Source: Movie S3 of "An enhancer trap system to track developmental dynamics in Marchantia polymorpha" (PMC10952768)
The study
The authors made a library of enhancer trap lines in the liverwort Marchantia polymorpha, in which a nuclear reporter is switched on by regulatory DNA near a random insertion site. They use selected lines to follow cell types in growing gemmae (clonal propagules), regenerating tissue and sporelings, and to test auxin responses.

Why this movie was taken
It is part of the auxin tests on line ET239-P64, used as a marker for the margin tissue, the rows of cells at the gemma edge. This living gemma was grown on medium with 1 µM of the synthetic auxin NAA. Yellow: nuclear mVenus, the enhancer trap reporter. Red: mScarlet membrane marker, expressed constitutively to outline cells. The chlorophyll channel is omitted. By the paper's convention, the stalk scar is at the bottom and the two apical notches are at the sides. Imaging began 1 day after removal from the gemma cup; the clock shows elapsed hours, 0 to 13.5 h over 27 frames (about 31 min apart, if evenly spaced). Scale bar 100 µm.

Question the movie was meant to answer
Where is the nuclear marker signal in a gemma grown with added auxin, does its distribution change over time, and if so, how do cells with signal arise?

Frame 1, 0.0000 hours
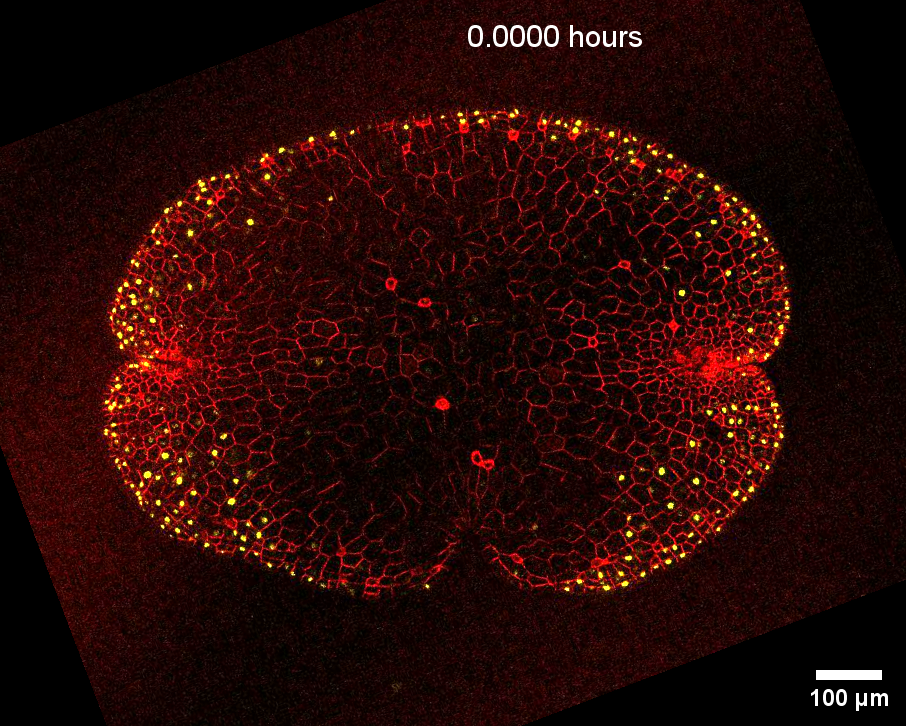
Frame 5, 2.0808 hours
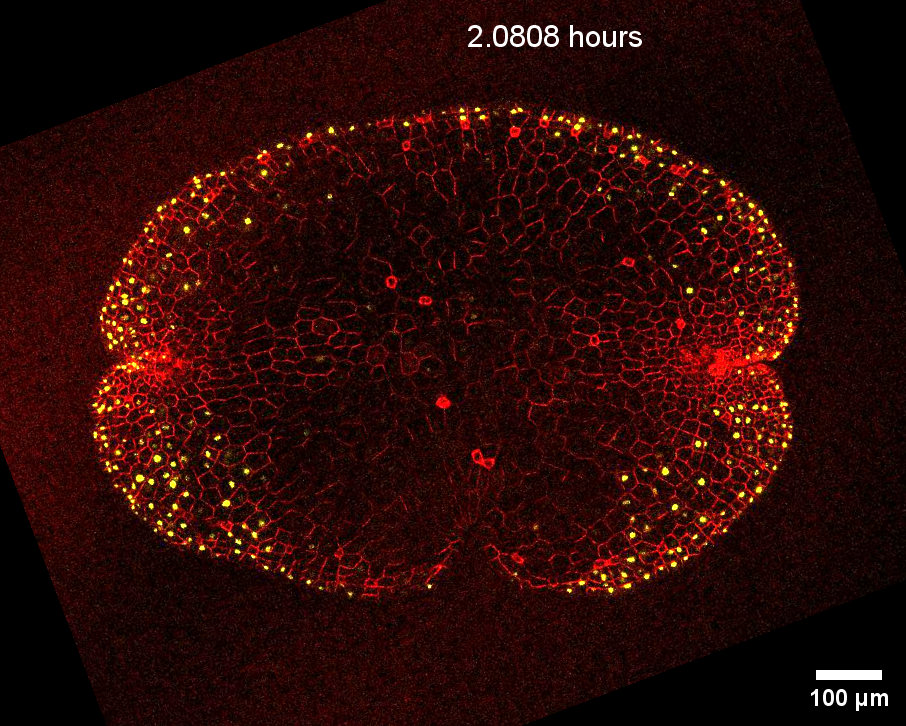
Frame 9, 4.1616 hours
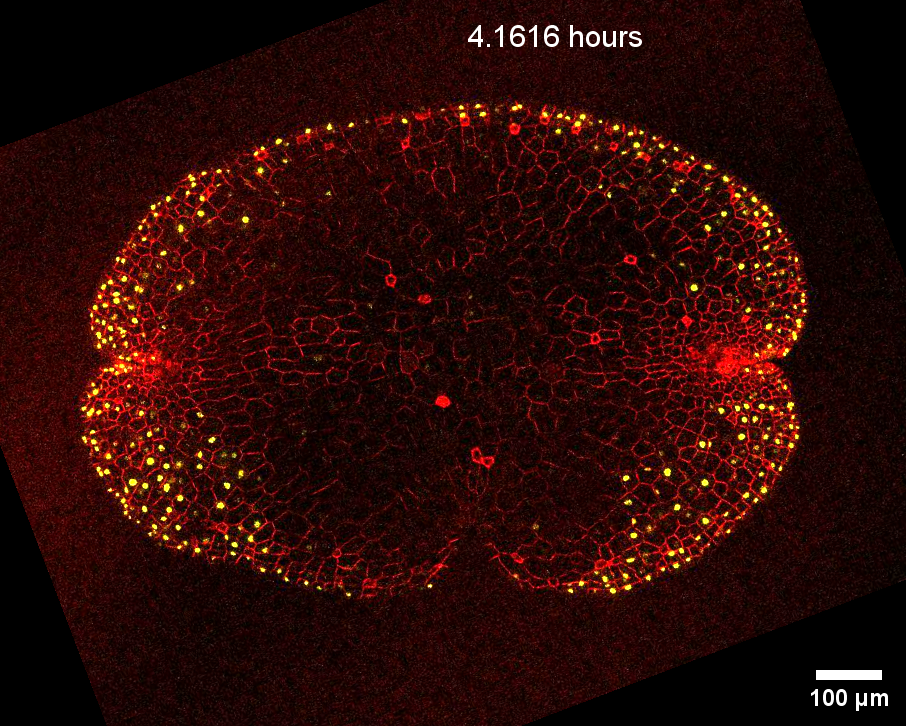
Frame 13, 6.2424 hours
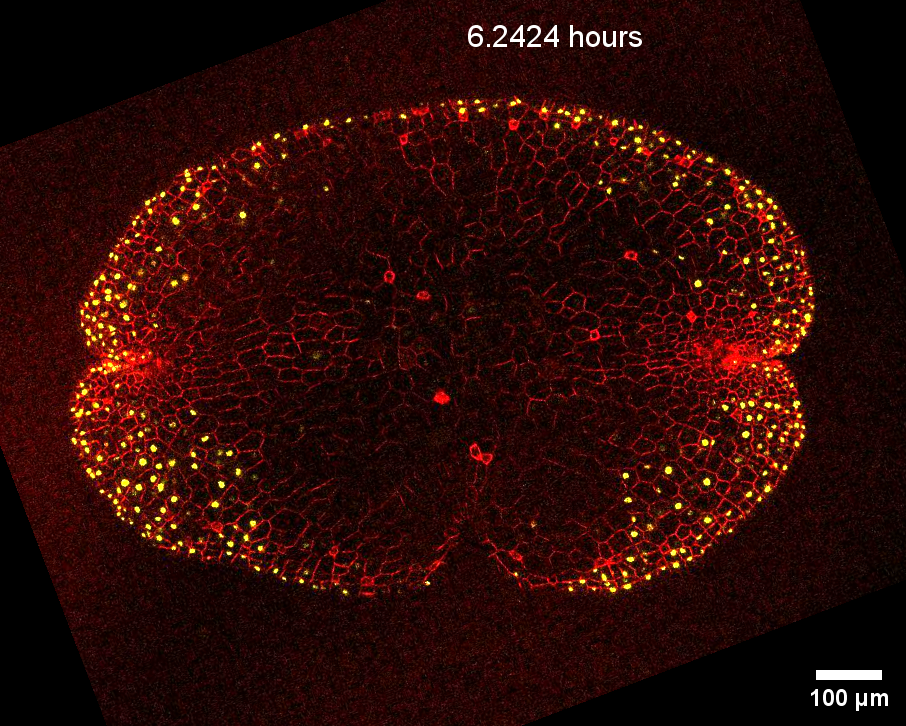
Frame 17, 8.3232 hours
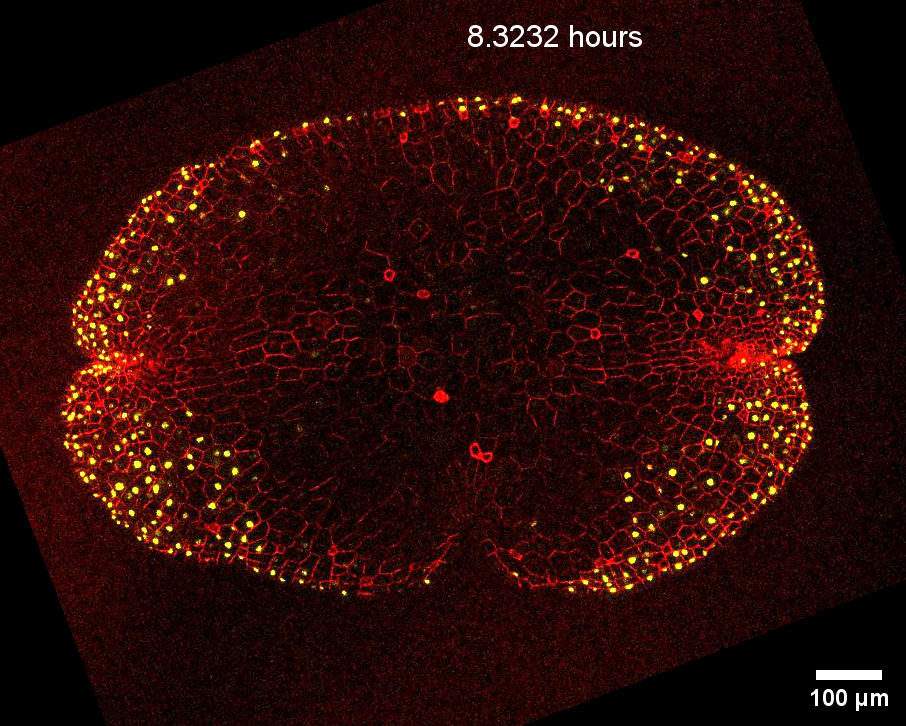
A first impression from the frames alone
Notch-to-notch growth on this side comes largely from a narrow extension band set back from the notch. Seen: natural landmarks (cells with intense membrane signal and one lone bright inner nucleus) divide this side into segments. By eye, the segment from the centre to the first strongly labelled cell behind the notch lengthens by only a few percent. The next segment, up to the strongly labelled cell near the notch, lengthens by roughly 40-50%. A second, partly independent pair (another strongly labelled cell and the lone bright nucleus) gives a similar value. From there to the notch cleft, extension is much smaller, roughly 10-20%. The notes place growth beside and behind the notches but do not resolve this peak. Inference: cells leaving the notch may pass through a distinct elongation zone, roughly 130-250 µm behind the cleft, before stopping in the mature centre. It could be normal gemma growth or an effect of NAA.

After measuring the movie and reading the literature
Gemma lengthens mainly in band behind notch
In one auxin-treated liverwort gemma, lengthening between the two growing tips comes mostly from a band of cells about 170-180 µm behind each tip that stretches almost only lengthwise; two untreated gemmae have a similar band, but theirs also widens.

What cannot be tested comes first: there is one NAA gemma, no sibling control and no z-stack, so any effect of auxin on growth is a lead only.

A Marchantia gemma grows from two notches at opposite ends. The first reader saw by eye that lengthening on the right comes from a band behind the notch. Measurement confirms this, in 2 of 2 notches. The reader's landmarks lengthen by 5% (centre), 45% and 46% (band) and 9% (near the cleft) in 13 h. Dense membrane tracking gives strain near zero in the centre and peaks of 67% and 57%, 170-180 µm behind the clefts. A 150 µm band supplies about 70% of the extension on each side. Growth there is lengthwise: x1.5-1.6 along the axis, x1.01 across it. Seven of 7 outlined cells lengthen with no new cross wall seen, though the later outlines follow the tracking and the 3 oblique left cells also gain vertical extent.

The zone is not a fixed patch of cells. Inner tissue slows or stops while tissue nearer the notch speeds up, so cells seem to enter it, elongate and leave. Tilt is unlikely: two matching tilts of about 50 degrees would have to flatten steadily while the flanks did less.

The band itself is not an auxin effect. Tracking of two untreated gemmae gives a set-back axial peak in 11 of 12 notch-windows, although in the younger S2 window it barely exceeds the near-notch rate. What differs is widening: the transverse/axial rate at the peak is 0.17-0.60 in 12 of 12 untreated notch-windows and 0.01-0.07 with NAA. This holds with the same pipeline at similar intervals and, for S2, in the membrane channel. Two measurements go against a wider NAA story. Low axial growth beside the notch also occurs in S2 at 41-51 h, when that gemma is the same size. And the untreated ratio falls with age, though it stays at 0.28-0.33 in that size-matched window.

The source paper says that cells leaving the notch stop dividing and expand; the figures viewed plot no growth. The nearest study, of untreated gemmae, reports a slow centre, notch-confined division and anisotropic expansion. Another found growth decaying from the notch. Auxin-treated thalli are reported to lack lateral growth.

The observation is solid and mostly expected. Left open is whether NAA suppresses widening. A direct test is strain mapping of several sibling gemmae with and without NAA, with division counts and z-stacks.

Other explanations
(a) Tilt or changing optical plane. For: Methods describe maximum projections, no z information. Against: 2 of 2 notches match, x1.6 needs about 50 degrees of initial tilt, rates stay steady and pass through tissue, flanks extend less. Not directly testable here; about 0.04.
(b) Tracking artefact. Against: landmarks agree, a multiscale tracker agrees. About 0.01.
(c) Division-driven extension. Against: 0 of 7 outlined cells show a new cross wall, divisions are known to concentrate at the notch. No full division count was made. About 0.05.
(d) Smooth maximum at the notch. Rejected for axial strain in this movie. In controls axial rate is often a plateau from notch to band and transverse rate peaks at the notch, so their areal growth is closer to this.
(e) The NAA/control difference is stage, plant-to-plant or recording variation. Cannot be excluded; about 0.7.

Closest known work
Nearest: PMC10576037 (opened; figures not viewed): per-cell growth of untreated gemmae every 3 h for 60 h. Same: slow centre, high growth around the notch and in lobes, division confined near the notch, anisotropic expansion, areal peak 24-36 h. Left as new: position and rate of the axial band, its movement through tissue, and its near-zero widening in one NAA gemma. Its figures may show the band.
PMC5226888 (opened): growth decays with distance from the notch; model needs suppression at the apex. Older thalli, isotropic growth rule.
PMC13320805 (opened): away from the meristem division falls and expansion rises; no strain map in passages read.
PMC4447368 (opened): auxin-treated thalli "lacked lateral growth"; 10 µM, later stages, no strain measurement.
PMC4447296 and PMC11589480: seen in search only, not opened.

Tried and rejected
Dropped on re-checking: that NAA lowers axial growth beside the notch (matched by the size-matched untreated window), and that the NAA gemma is larger than all controls. Weakened: that the NAA band is narrower. Untreated half-maximum widths run to below 60 µm on the notch side in 11 of 12 notch-windows, but on the centre side 210-340 µm overlaps 220-240 µm with NAA. Also checked: tracker, sampling interval, imaging channel. The first dense run gave no output and was rerun. S1/S2 windows at 0-12 h are too early to match; S1 left at 36-48 h is unreliable.

